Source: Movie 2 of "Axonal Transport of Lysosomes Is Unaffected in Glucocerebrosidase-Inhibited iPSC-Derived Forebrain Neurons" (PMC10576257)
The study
The authors use Conduritol B Epoxide (CBE) to inhibit the lysosomal enzyme glucocerebrosidase in forebrain neurons derived from human (healthy male donor) induced pluripotent stem cells, and examine organelle transport in axons and lysosomal rupture.

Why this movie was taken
It is part of the mitochondrial transport experiment. Neurons were treated with 100 µM CBE for 10 days or left as controls, transfected at 54 days in vitro with MTS-dsRed2, which marks mitochondria (shown bright on black), and imaged live about 24 h later by wide-field fluorescence with a 63× lens. Axons were imaged about 150-200 µm from the cell body. After the title card there are two panels: control axon above, labelled proximal on the left and distal on the right; CBE-treated axon below, with no direction labels of its own. One frame every 2 s; caption: 90-s recording (methods: 3 min), played at 4× real time. Scale bar 10 µm. No printed clock.

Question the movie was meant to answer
How do mitochondria behave along the axon, in either direction, in control and CBE-treated neurons?

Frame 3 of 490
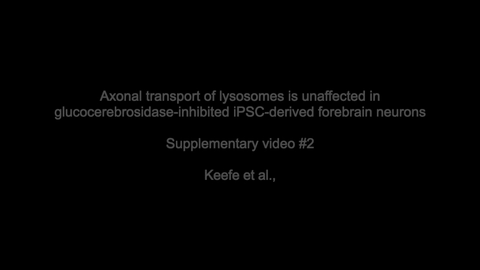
Human forebrain axons depend on motors to distribute mitochondria far from the cell body. In axons generally, microtubules point their plus ends toward the tip, so kinesin-1, linked to mitochondria through Miro and TRAK adaptors, carries them outward, while dynein-dynactin brings them back. Many axonal mitochondria are nonetheless parked at any moment, some held by anchors such as syntaphilin, where they supply ATP and buffer calcium.

Glucocerebrosidase acts in a different organelle, breaking down glucosylceramide inside lysosomes. CBE binds its active site covalently, so ten days of treatment should let glucosylceramide and related lipids build up. Mitochondria could suffer indirectly, for instance if damaged lysosomes clear them poorly or if energy supply, calcium or the microtubule tracks are disturbed. MTS-dsRed2, imported into the matrix, will show whether they still travel both ways; it reports position and shape, and is not a direct readout of respiration.

No axon is visible yet, so the state of the mitochondria is unknown. The frame holds only the paper's title card, which says lysosome transport is unaffected by the inhibition. That is the authors' conclusion about another organelle, and it does not settle how mitochondria behave here.

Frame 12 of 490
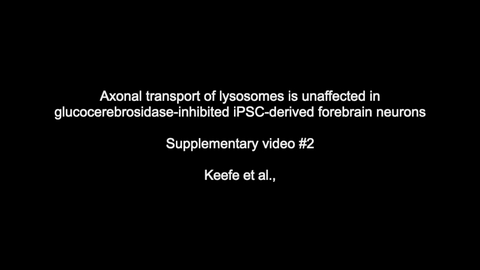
Neither axon has come into view yet, so the mitochondria have shown nothing about their movement in control or CBE-treated neurons; the title card has only faded up to full brightness, and that brightening is not MTS-dsRed2 signal.

When the axons appear, the useful evidence will be how each mitochondrion behaves over time. In other neurons, moving mitochondria typically travel at a few tenths of a micrometre to about one micrometre per second, with pauses, so at one frame every 2 s a motor-driven organelle should advance steadily along the axon, while a docked one should only jiggle in place. If glucocerebrosidase inhibition harmed the microtubule tracks or the energy supply, movement would probably falter in both directions; a fault in one motor or adaptor could bias it, though kinesin and dynein often depend on each other. One axon per condition can illustrate such a difference but cannot establish it.

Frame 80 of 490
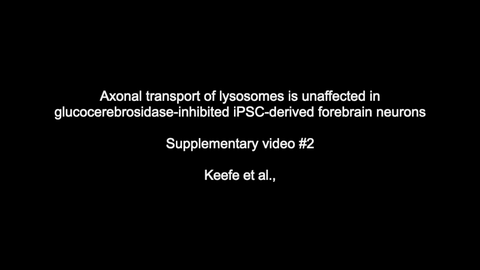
The neurons are still out of view: the title card has simply stayed up, so no mitochondrion in either the control or the CBE-treated axon has been observed, and this interval says nothing about transport.

One point is worth settling before the axons appear. The card speaks of lysosomes, whereas the label in this recording is MTS-dsRed2, which the import machinery delivers to the mitochondrial matrix, so the organelles to come should be read as mitochondria. The two cargoes are not interchangeable. In other neurons, lysosomes recruit kinesins largely through Arl8 and its partners, while mitochondria use Miro and TRAK, although both share microtubules and dynein. Normal lysosome movement would therefore suggest that the shared tracks are intact, but it could not rule out a defect confined to mitochondrial adaptors, docking or energy supply.

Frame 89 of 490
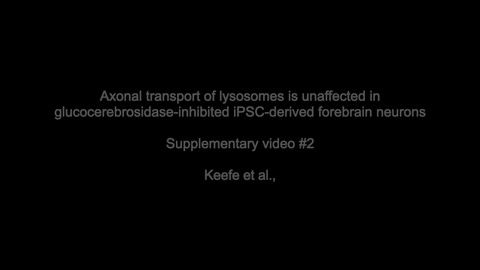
Neither axon has appeared, so mitochondrial transport in the control and CBE-treated neurons is still unobserved; the title card is only fading out, and that dimming is not loss of MTS-dsRed2 signal or bleaching.

Once the axons come up, the first still view will show how mitochondria are spaced and shaped before any movement can be judged. In other neurons, axonal mitochondria are usually short, separate rods or dots, with gaps between them, because fission keeps them small enough to enter and travel along a thin process. Swollen, clumped or unusually fragmented mitochondria in the treated axon would hint at stress or poor turnover, perhaps downstream of lysosomes overloaded with glucosylceramide. Similar spacing and shape would not prove normal transport, since a parked mitochondrion and a moving one can look alike in a single frame.

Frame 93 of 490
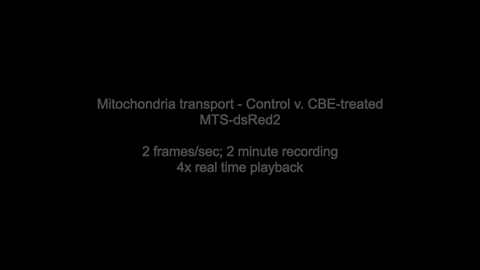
The mitochondria in both axons are still unseen, so nothing has yet been shown about their movement. A second card has come up, and it confirms that the cargo here is mitochondria labelled with MTS-dsRed2, in control versus CBE-treated neurons, rather than the lysosomes named in the title.

The card also gives 2 frames per second and 2 minutes, which conflicts with the one frame every 2 s I assumed earlier, so that interval should be treated as uncertain. Possibly the card means the playback rate, since images taken 2 s apart and shown at 4× would change twice per second. This matters for the motors: a mitochondrion travelling at 0.5 µm/s would advance about 1 µm between images taken 2 s apart, but only 0.25 µm at 0.5 s. Direction, pausing and the share of mitochondria that move will therefore be safer to read than absolute speed. Over a minute or two, a mitochondrion that stays put may be only pausing, not stably docked.

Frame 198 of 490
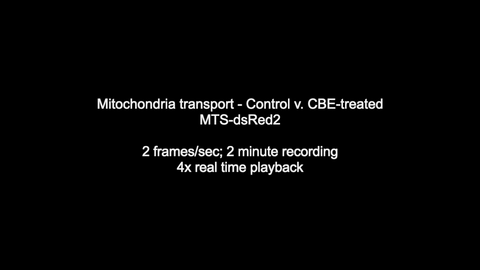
The mitochondria in both axons are still out of view: the second card has only reached full brightness and stayed up, so this interval shows nothing about how glucocerebrosidase inhibition affects their transport.

The label itself says something about what to expect. The neurons were transfected only about a day before imaging, and the axons are viewed 150-200 µm from the cell body. Any labelled mitochondrion there probably either received MTS-dsRed2 near the cell body and was carried out, imported precursor that had diffused down the axon, or gained labelled matrix by fusing with another mitochondrion. At 0.5 µm/s, 200 µm takes under 7 minutes of uninterrupted travel, so a day would suffice even for organelles that pause often. Labelled mitochondria in the CBE-treated axon would therefore fit with some outward transport having persisted, but would be weak evidence beside direct movement.

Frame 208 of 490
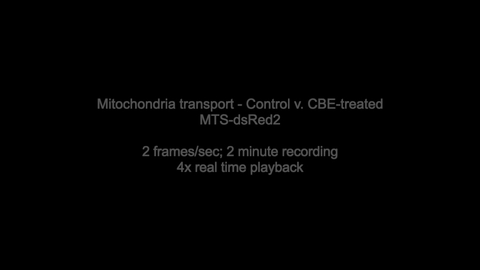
The mitochondria in control and CBE-treated axons remain unseen, because the second card is only fading out; its dimming says nothing about MTS-dsRed2 or about transport.

One limit on the coming comparison concerns direction. The control axon is labelled proximal to distal, so a mitochondrion moving toward the distal end can be read as outward travel, probably kinesin-driven, and one moving back as probably dynein-driven. The treated axon has no direction labels of its own, so assigning motors there means assuming it lies the same way round. Movement both ways would still show that opposing transport persists after glucocerebrosidase inhibition, whichever end faces the cell body. A one-way bias would be harder to interpret, since in other neurons few axonal mitochondria move at once, and a short stretch may catch only one or two by chance.

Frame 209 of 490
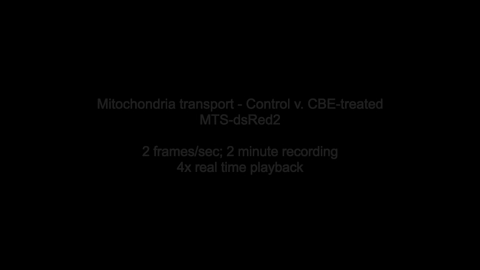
The mitochondria in the control and CBE-treated axons are still unseen: the second card has faded almost to black, with no MTS-dsRed2 signal behind it, so this step adds nothing about transport after glucocerebrosidase inhibition.

When the axons appear, parked mitochondria will serve as an internal reference. If a living axon shifts or the focus drifts, all its mitochondria should move or blur together, whereas a motor-driven mitochondrion changes its distance from stationary neighbours. Where a moving mitochondrion meets a parked one, the label alone may not distinguish passing from brief contact or fusion, because in wide-field images the two matrix signals merge while they overlap.

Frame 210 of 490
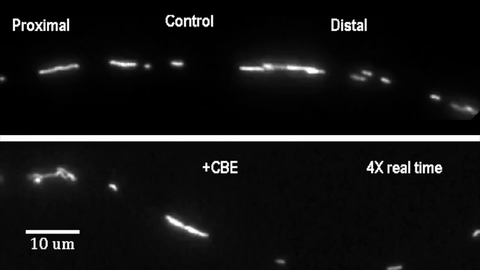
Mitochondria are distributed along both axons as separate units with unlabelled gaps between them, the usual result of fission balanced against fusion, with motors and anchors setting the spacing. The control axon holds dots of about 1 µm, rods of roughly 5-7 µm and a stretch about 16 µm long. That stretch has steps and uneven brightness, so it is probably several mitochondria end to end or overlapping, although wide-field imaging cannot exclude one fused organelle. My earlier expectation of mostly short rods was too narrow.

The CBE-treated axon also has short mitochondria and a rod of about 8-9 µm, plus an irregular, looped group that could be overlapping or bent mitochondria. It shows neither wholesale fragmentation nor obvious swelling. Its mitochondria look sparser, but one axon running along the edge of its panel cannot establish a loss. Labelled mitochondria have reached this region in both conditions; whether any are moving now needs later frames.

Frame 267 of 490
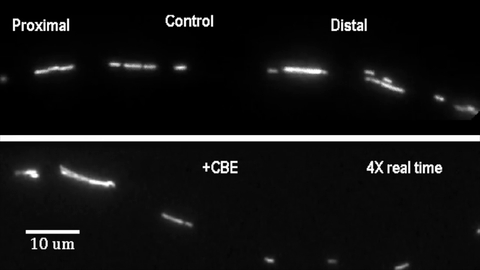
Mitochondria are travelling both ways in both axons, among neighbours that stay parked, as when motors move some while anchors hold others. In the control, a rod of about 5 µm leaves the long stretch, slides alongside its stationary partner and joins the distal group some 25 µm on: outward transport, probably by kinesin-1. The long stretch was therefore probably several mitochondria. A small dot makes an equally long run inward, about 26 µm past two parked rods to the proximal edge, probably on dynein. Another mitochondrion then appears at that edge and travels outward about 25 µm, past both rods.

The CBE-treated axon also moves cargo both ways. Its 8-9 µm "rod" was probably several mitochondria: a bright part leaves toward the looped group, exposing a dimmer rod that stays, while a dot appears beyond the other end and runs about 16 µm the opposite way. A dot farther along moves about 8 µm in that second direction. The looped group opens into separate pieces. Tracks and opposing motors therefore still work here after inhibition. Whether neighbours fuse or only overlap remains unresolved.

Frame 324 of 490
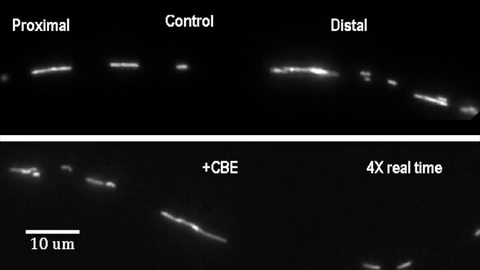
Motors move mitochondria in runs and pauses in both axons while docked neighbours hold their places. In the control, the mitochondrion at the distal end of the proximal trio runs outward, pauses beside a parked dot, then continues to the long distal cluster, about 22 µm in all, pausing again before it slides into the cluster. Farther out, a rod advances about 4 µm, waits, then moves on to overlap the next dot. Such pauses fit motors disengaging, competing or meeting crowding; this label cannot say which.

The CBE-treated axon again moves cargo both ways. A bright mitochondrion leaves the long stretch, passes the group next to it and exits at the near edge of the field, at least 10 µm away. Then a long mitochondrion slides off its parked partners in the opposite direction, leaving a small curled one and a dim rod with a bright dot; it reaches the next rod about 14 µm on, overlaps it and emerges beyond. Two dots farther on travel about 20 and 6-8 µm the same way, the faster overtaking the slower, and stop near a parked rod, where the slower slips back about 2 µm before closing up again. Merged outlines, including the closed gap between two control rods, could be contact or fusion.

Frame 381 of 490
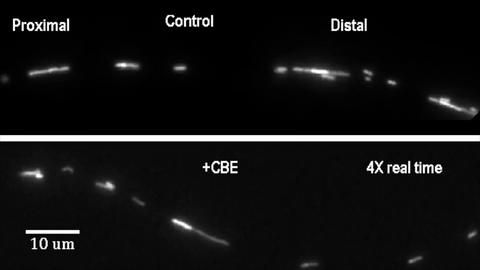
In the control, motors mostly reshuffle mitochondria within groups. A short mitochondrion slides outward beneath the distal cluster by about 7 µm, while the cluster's proximal end separates as a short piece and its dim distal end reaches about 2 µm farther out. Farther along, a rod advances about 3 µm and meets its neighbour; nearer the cell body, one rod shortens and brightens at one end, probably two mitochondria sliding over each other.

The CBE-treated axon still supports long runs and reversals. A dim, 3-µm mitochondrion emerges from the group nearest the field edge, passes the curled mitochondrion and the next group, and is nearing the long stretch after about 18 µm. The stretch's dim part slides about 6-8 µm toward the groups and then returns, while its bright rod stays. The combined signal of the stretch holds nearly steady throughout, so this is probably one mitochondrion reversing and not one lost and another arriving. Meanwhile the mitochondrion at the lower edge travels a net 12 µm toward the groups, against the small one's direction and with some backtracking, while its neighbour steps 2 µm the other way. Opposing movement therefore persists, which argues against a one-way bias.

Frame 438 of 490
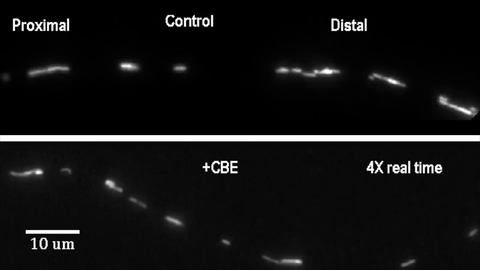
Motors continue to separate overlapping mitochondria, and one now reverses. In the control, a dim rod slides out of the distal cluster and travels about 10 µm outward past two small dots, leaving one behind and lining up with the next. The short mitochondrion beside the cluster goes outward about 4-5 µm, pauses, then backtracks about 8-9 µm, passing under its bright neighbour. That probably reflects a switch from kinesin to dynein; in cell extracts one TRAK2 complex can hold both motors [PMC8319186]. The proximal rods barely move, so drift cannot explain these runs.

In the CBE-treated axon, two mitochondrial runs cross. The dim part of the long stretch separates and runs about 16 µm outward along the field's lower edge, while the lower-edge mitochondrion comes the opposite way; they overlap, separate, and the latter apparently continues to a small group near the parked bright rod, about 18 µm in all. Dim signal later leaves that group, brightens the parked rod and reappears beyond it: probably the same mitochondrion resuming its run, though overlap hides its identity. The dim run then shortens and brightens, as if it were two mitochondria sliding over each other. Movement both ways persists after inhibition, but two axons cannot show that rates are equal.

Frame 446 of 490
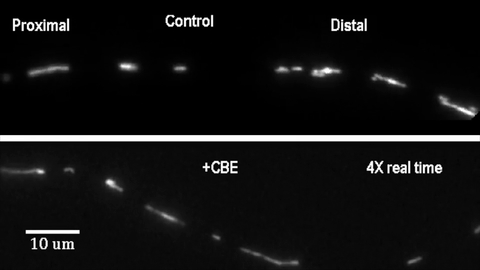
Over a few image steps, opposing motors keep shifting individual mitochondria in the CBE-treated axon. The dim mitochondrion that had passed the parked bright rod now reverses: it moves back about 2 µm, slows, then meets the rod again so that the gap between them closes, which could be contact, overlap or the start of fusion. Meanwhile, the small dot farther along moves about 2 µm the other way, while the two mitochondria at the far end each shift about 1 µm away from it. These simultaneous opposite movements cannot be drift.

The pair at the lower edge lengthens by about 3 µm toward the dot while its bright part dims, as expected if two overlapping mitochondria slide apart, though stretching of one tubule remains possible. The leftmost rod likewise extends past the field edge and dims.

The control is quieter: the short mitochondrion that had backtracked moves outward 1-2 µm beneath its bright neighbour, a second reversal, and the proximal rods stay docked.

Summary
Axons distribute mitochondria by balancing microtubule motors against anchoring. Kinesin-1 typically carries them outward and dynein brings them back, while others stay docked as local sources of ATP and calcium buffering. Titles occupied the movie until frame 209; MTS-dsRed2 then showed separate mitochondria along both axons from frame 210 to 446. Each panel shows about 80 distinct images, which would last about 160 s at one every 2 s, against 90 s in the caption and 2 minutes on the card. The fastest runs cover about 6 µm between images, or 3 µm/s even at 2 s; fast phases in zebrafish axons average 0.6-0.8 µm/s [PMC6579510], so absolute speeds should not be trusted here.

By frame 267, mitochondria were moving both ways in each axon; one control rod had gone outward about 25 µm and a dot inward about 26 µm. By frame 324, runs with pauses covered about 22 µm in control and 20 µm after CBE, where another mitochondrion left the field the opposite way. Between frames 324 and 381, the control mostly reshuffled within groups, while CBE mitochondria ran about 18 and 12 µm in opposite directions and one slid away and back. By frame 438, a control mitochondrion had reversed and two CBE runs of about 16-18 µm had crossed. Opposite movements continued to frame 446, while several rods, notably the control's proximal one, stayed docked.

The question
In both axons, some mitochondria stay parked while others run, pause and move in either direction. Control runs appear by frames 267, 324 and 438, with inward movement by 267 and 438. CBE-treated mitochondria move both ways by frames 267, 324, 381, 438 and 446, so ten days of inhibition did not abolish either direction of transport here.

The movie answers the question partly. It shows bidirectional movement clearly, but one axon per condition, frequent overlap and uncertain timing prevent comparison of speeds, moving fractions or directional bias. The treated axon's unlabelled ends leave outward and inward unassigned. The title's claim concerns lysosomes, which this movie does not show.

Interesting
First, long mitochondrial stretches came apart in both axons (frames 210-267 and 324-446). Many were probably overlapping, separable organelles, so a single image can overestimate length. I am fairly sure of separability, less so of the absence of fission. Photoactivating matrix GFP in one mitochondrion, with super-resolution imaging, would test continuity.

Second, mitochondria reversed in both axons. A control one moved outward, backtracked about 8-9 µm, then moved outward again (frames 381-446); a dim CBE one slid 6-8 µm and returned (frames 363-381). Both motors may be bound and alternately engaged: TRAK2 can hold both in one complex [PMC8319186], although other reconstitution work finds kinesin-1 excluded from TRAK carried by dynein [PMC10011603]. The control reversal is fairly secure, the mechanism a guess. Faster two-colour imaging of TRAK1 and TRAK2, or acute dynein inhibition, could test it.

Third, moving mitochondria often paused beside or over parked ones (frames 267-446), although others passed them without stopping. Parked mitochondria might obstruct traffic, as reported in zebrafish axons, where pausing rises near stationary mitochondria [PMC6579510], or mark shared docking sites, perhaps near synapses; chance is a serious alternative. Confidence is low. Comparing pause positions with randomised ones, labelling presynaptic sites and removing syntaphilin would test this.

